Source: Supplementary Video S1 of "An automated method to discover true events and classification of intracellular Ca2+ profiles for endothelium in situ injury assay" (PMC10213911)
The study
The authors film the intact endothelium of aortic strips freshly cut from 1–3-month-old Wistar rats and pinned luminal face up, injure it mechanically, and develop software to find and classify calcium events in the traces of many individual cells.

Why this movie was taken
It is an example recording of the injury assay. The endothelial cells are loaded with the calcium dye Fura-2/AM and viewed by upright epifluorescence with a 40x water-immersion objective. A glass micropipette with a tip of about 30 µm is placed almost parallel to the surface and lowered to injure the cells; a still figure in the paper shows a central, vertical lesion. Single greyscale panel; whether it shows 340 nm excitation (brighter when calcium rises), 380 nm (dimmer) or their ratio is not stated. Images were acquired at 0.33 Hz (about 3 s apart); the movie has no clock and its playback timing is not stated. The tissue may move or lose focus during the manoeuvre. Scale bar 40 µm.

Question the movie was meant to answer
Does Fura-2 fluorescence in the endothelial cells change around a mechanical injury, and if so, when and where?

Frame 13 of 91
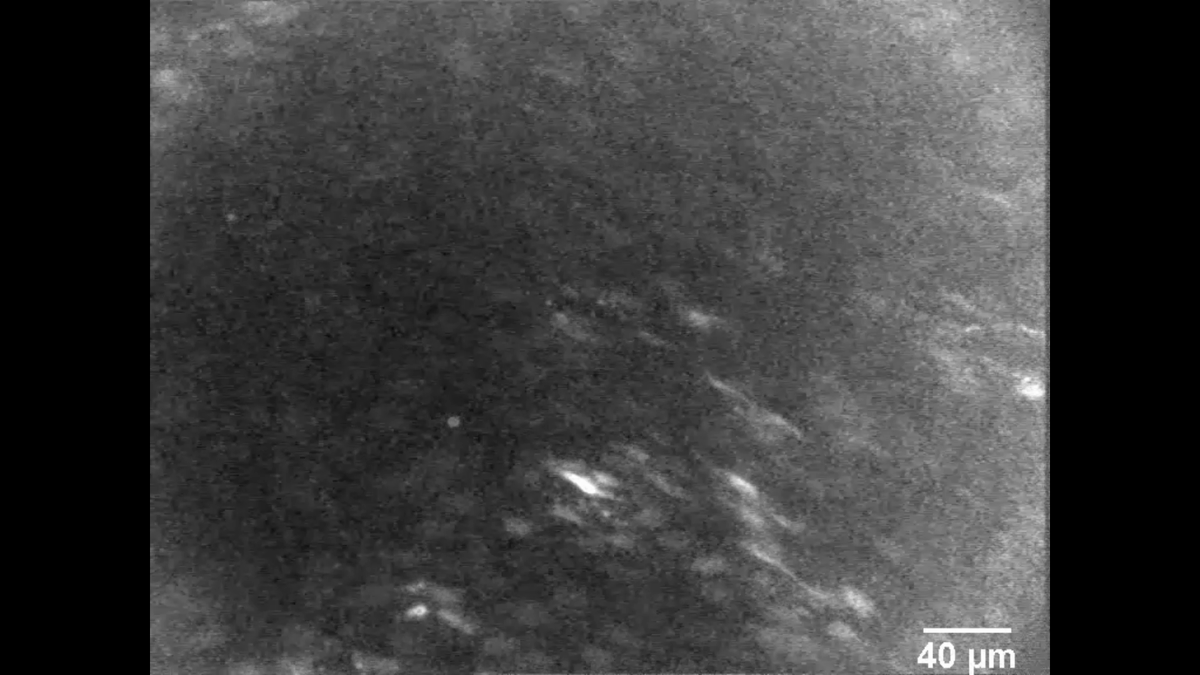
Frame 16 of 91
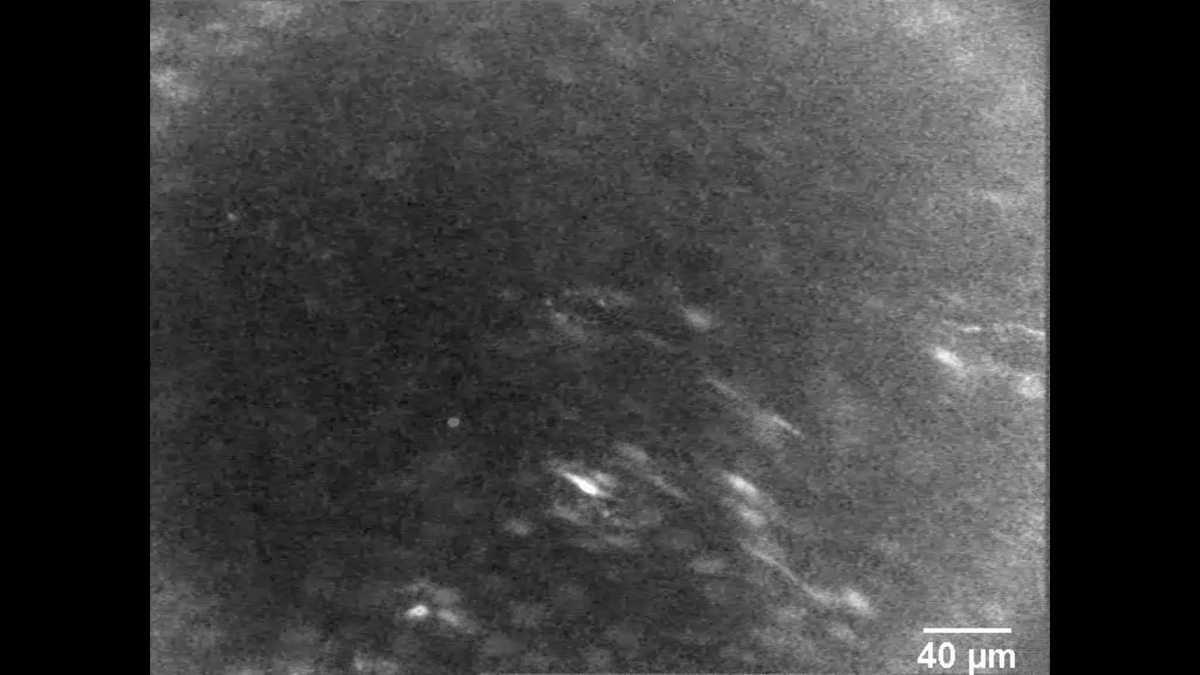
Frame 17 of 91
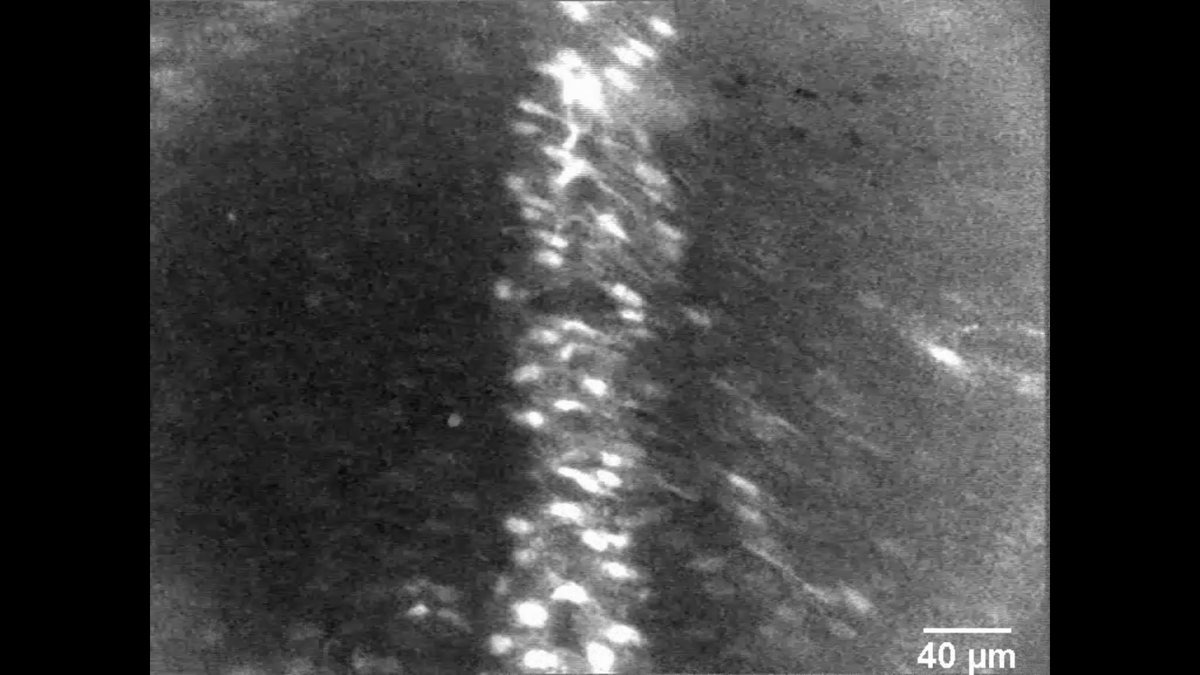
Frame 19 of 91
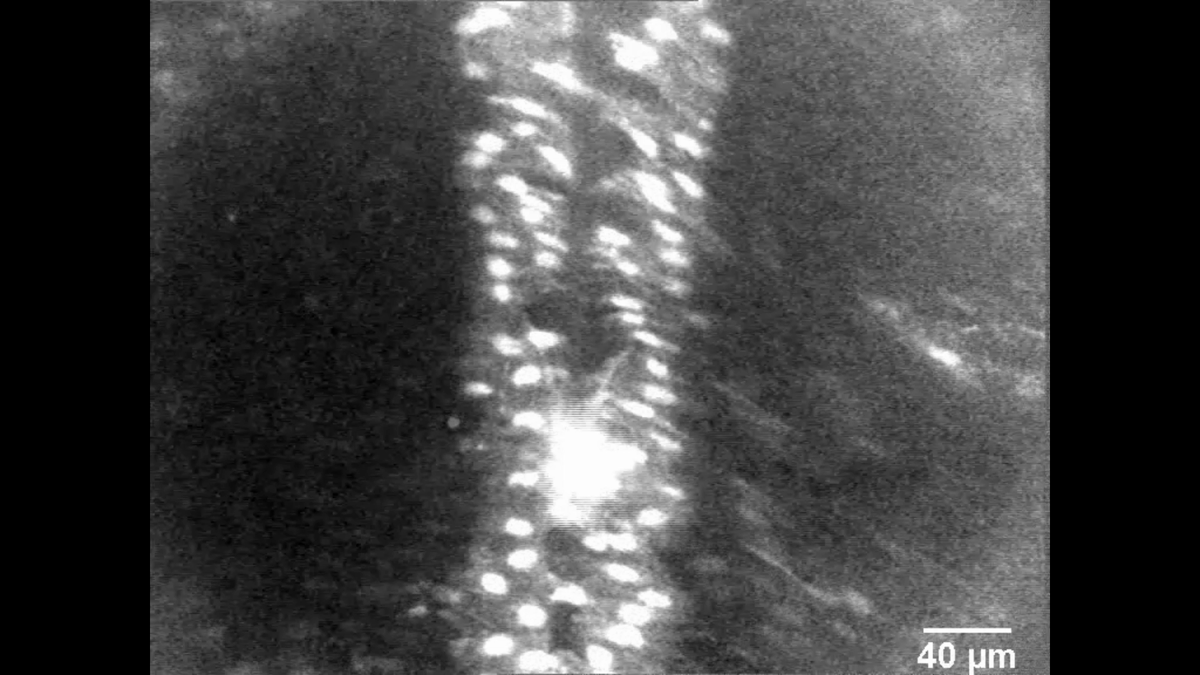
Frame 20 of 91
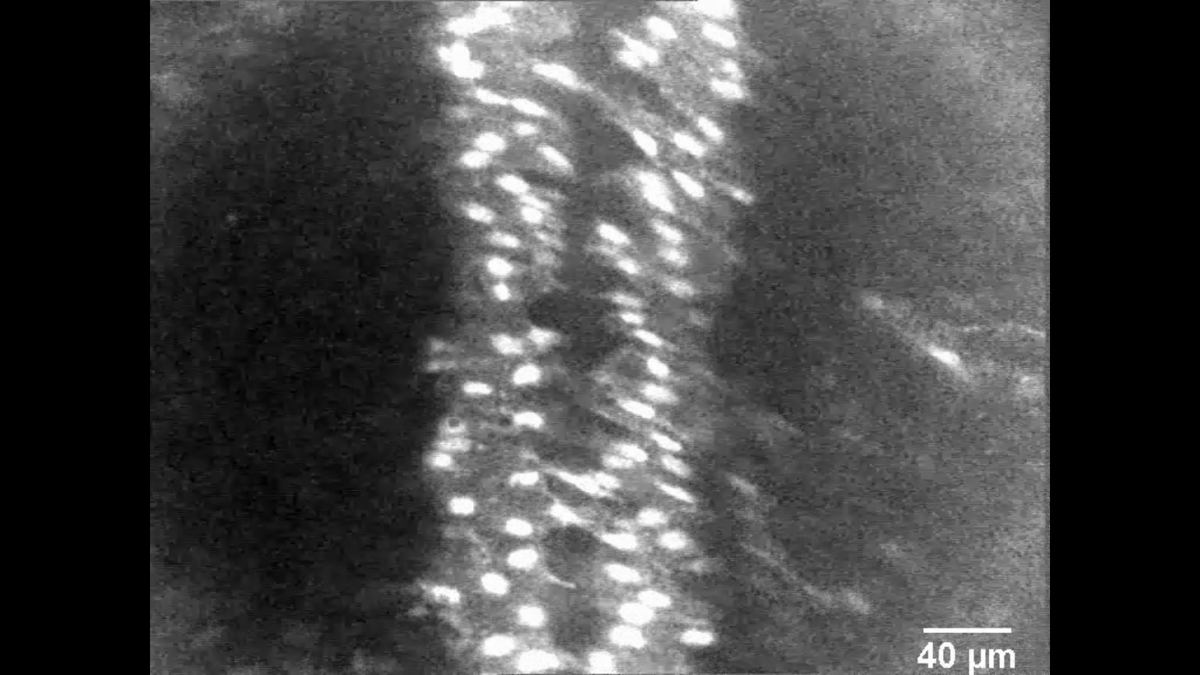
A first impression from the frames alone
A far locus repeatedly recruits cells in the inward direction, before and after injury. Seen: an edge cell lights before a spindle 35-40 µm inward at 13-16 and again around 71-76. In a different bout at 52-60, the spindle precedes a cell farther inward, and then that cell's neighbour. An outer right-flank cell lights at about the same time as the spindle in that bout. Inference: the recurring order suggests a preferred route, possibly along end-to-end gap junctions between aligned cells or from a sensitive initiator cell outside the field. It is not driven outward by the wound.

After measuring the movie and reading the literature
Distant aorta cells light in inward sequence
Far from a scratch in one rat aorta strip, cells along the same short line brightened one after another towards the wound in three bouts, the first starting just before the visible injury, but a field-wide test could not firmly separate the repeated order from chance.

The decisive tests, longer recordings, unscratched strips and blockers, cannot be run: the paper has one movie. The test that could be run came out mixed. Shifting every detected cell's event times independently, repeated neighbour sequences exceeded chance at only one of three detection thresholds (p = 0.22, 0.12, 0.035), and neighbour-following overall was not above chance (p 0.12-0.27). The claim is therefore limited to one line of cells in one strip.

What is seen is clear. After a scratch down the middle of rat aortic lining, a bright band widens from the wound. About 60-135 um beyond the first bright band, a line of elongated cells brightens in three bouts. With duplicates removed (61 distinct images of 91) and a drift under 2 um corrected, the edge cell flashes at frame 13, a spindle 42 um inward at 16, and faint signal reaches the next cell at 19-20. The wound flash appears only at 17. In the second bout the edge cell is silent; the spindle lights at 52, the next cell at 55-56 and its neighbour at 59. In the third, the edge cell lights at 71, an intermediate cell at 73-74 and the spindle by 76; the inner cell stays dark. Thus each link appears in 2 of 3 bouts. The first reader's observation is confirmed, except that a right-flank patch starts one image before the spindle in bout two (frame 50), rather than simply with it.

The interpretation is partly supported. The inward order and the early start argue against a wave driven outward by the wound, although the spindle rises just one image before the visible flash. Away from the flank, ordered pairs were mostly inward (17 to 3, 9 to 1 and 8 to 1); but the flank patch itself spreads outward twice, and a cruder count gave 12 to 6. Three groups start together at frame 71, so a shared trigger remains possible. That one cell triggers the next is inferred. Gap junctions and an initiator outside the field are untested; recent work in intact arteries argues for receptor relay rather than gap-junction diffusion.

The source paper counts events cell by cell before and after injury; none of its nine figures or the text read reports order between neighbours. Basal waves in opened human arteries are the nearest known result opened. What is left as new is a small, repeated sequence in rat aorta beside a wound: probably spontaneous multicellular waves, with chance a serious alternative.

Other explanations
1) Chance coincidence of independently active cells (~25%). For: the selection-corrected test is mostly non-significant for repeats (p 0.22, 0.12, 0.035) and total followings are not above chance; 14-24 detected cells are active in that area. Against: SE lighting between E and S, inward excess, chains p 0.04 and 0.014 at the two stricter thresholds.
2) Shared regional trigger (mediator, bath movement, contraction) with different latencies (~15%). For: F starts at 50 before S at 52; F, M and E all start at 71. Against: bout 1 involves only this line; stepwise order.
3) Wound- or pipette-driven signal, for bout 1 (~5% as the whole account). For: S begins one distinct image before the visible flash, so pipette approach is not excluded; bouts 2-3 are post-injury and an indirect effect of injury cannot be excluded. Against: E, the furthest, starts at 13; order is towards the wound.
4) Motion, focus or duplicate-frame artefact (<3%). Against: drift <2 um and smooth; local onsets of 50-100 grey levels; order survives duplicate removal.

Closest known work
NEAREST OPENED: PMC9040708 (opened at keyword passages): basal Ca2+ signals in opened human peripheral arteries, from focal transients to broad waves; cites basal dynamics in rodents and pigs. Same: unstimulated activity in pinned intima. Left as new: a neighbour-to-neighbour sequence seen more than once on one line in rat aorta, beside an injury.
PMC9170162 (opened at passages): signal propagation between two neighbouring cells and IP3-evoked waves in intact mesenteric endothelium. Differs: evoked, network-wide.
PMC12243451 (opened at passages): IP3-evoked spread by receptor relay, not gap-junction diffusion. Bears on mechanism only.
PMC3851245 (opened at passages): same laboratory's scrape preparation; wound-edge NO and connexin hemichannels. Differs: wound edge.
PMC6982087 (opened at passages): resting Fura-2 in excised rat aorta; no spontaneous wave in those passages.
PMC10952239, PMC4836367 (search openings only): agonist-evoked waves and clusters of sensitive cells. Berra-Romani 2008 and 2012, cited for injury Ca2+ signals in this tissue, were not opened and may contain distant events.

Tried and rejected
Drift or focus as cause (tracked and corrected). Duplicate frames as cause of lags (removed). Inward order as a rule for the whole field (flank spreads outward; cruder count 12 to 6). Excess neighbour-following in general (tested, not found). N1 in bout 2 fed from flank patch F: F spreads outward to ~x 806, but the gap at x 835 rises only to 103 while N1's S-facing end and the S-N1 gap brighten first or together; S is likelier, not proven. E as sole initiator (silent in bout 2). 'Spindle' as one body in bout 3: it is SE, then S.

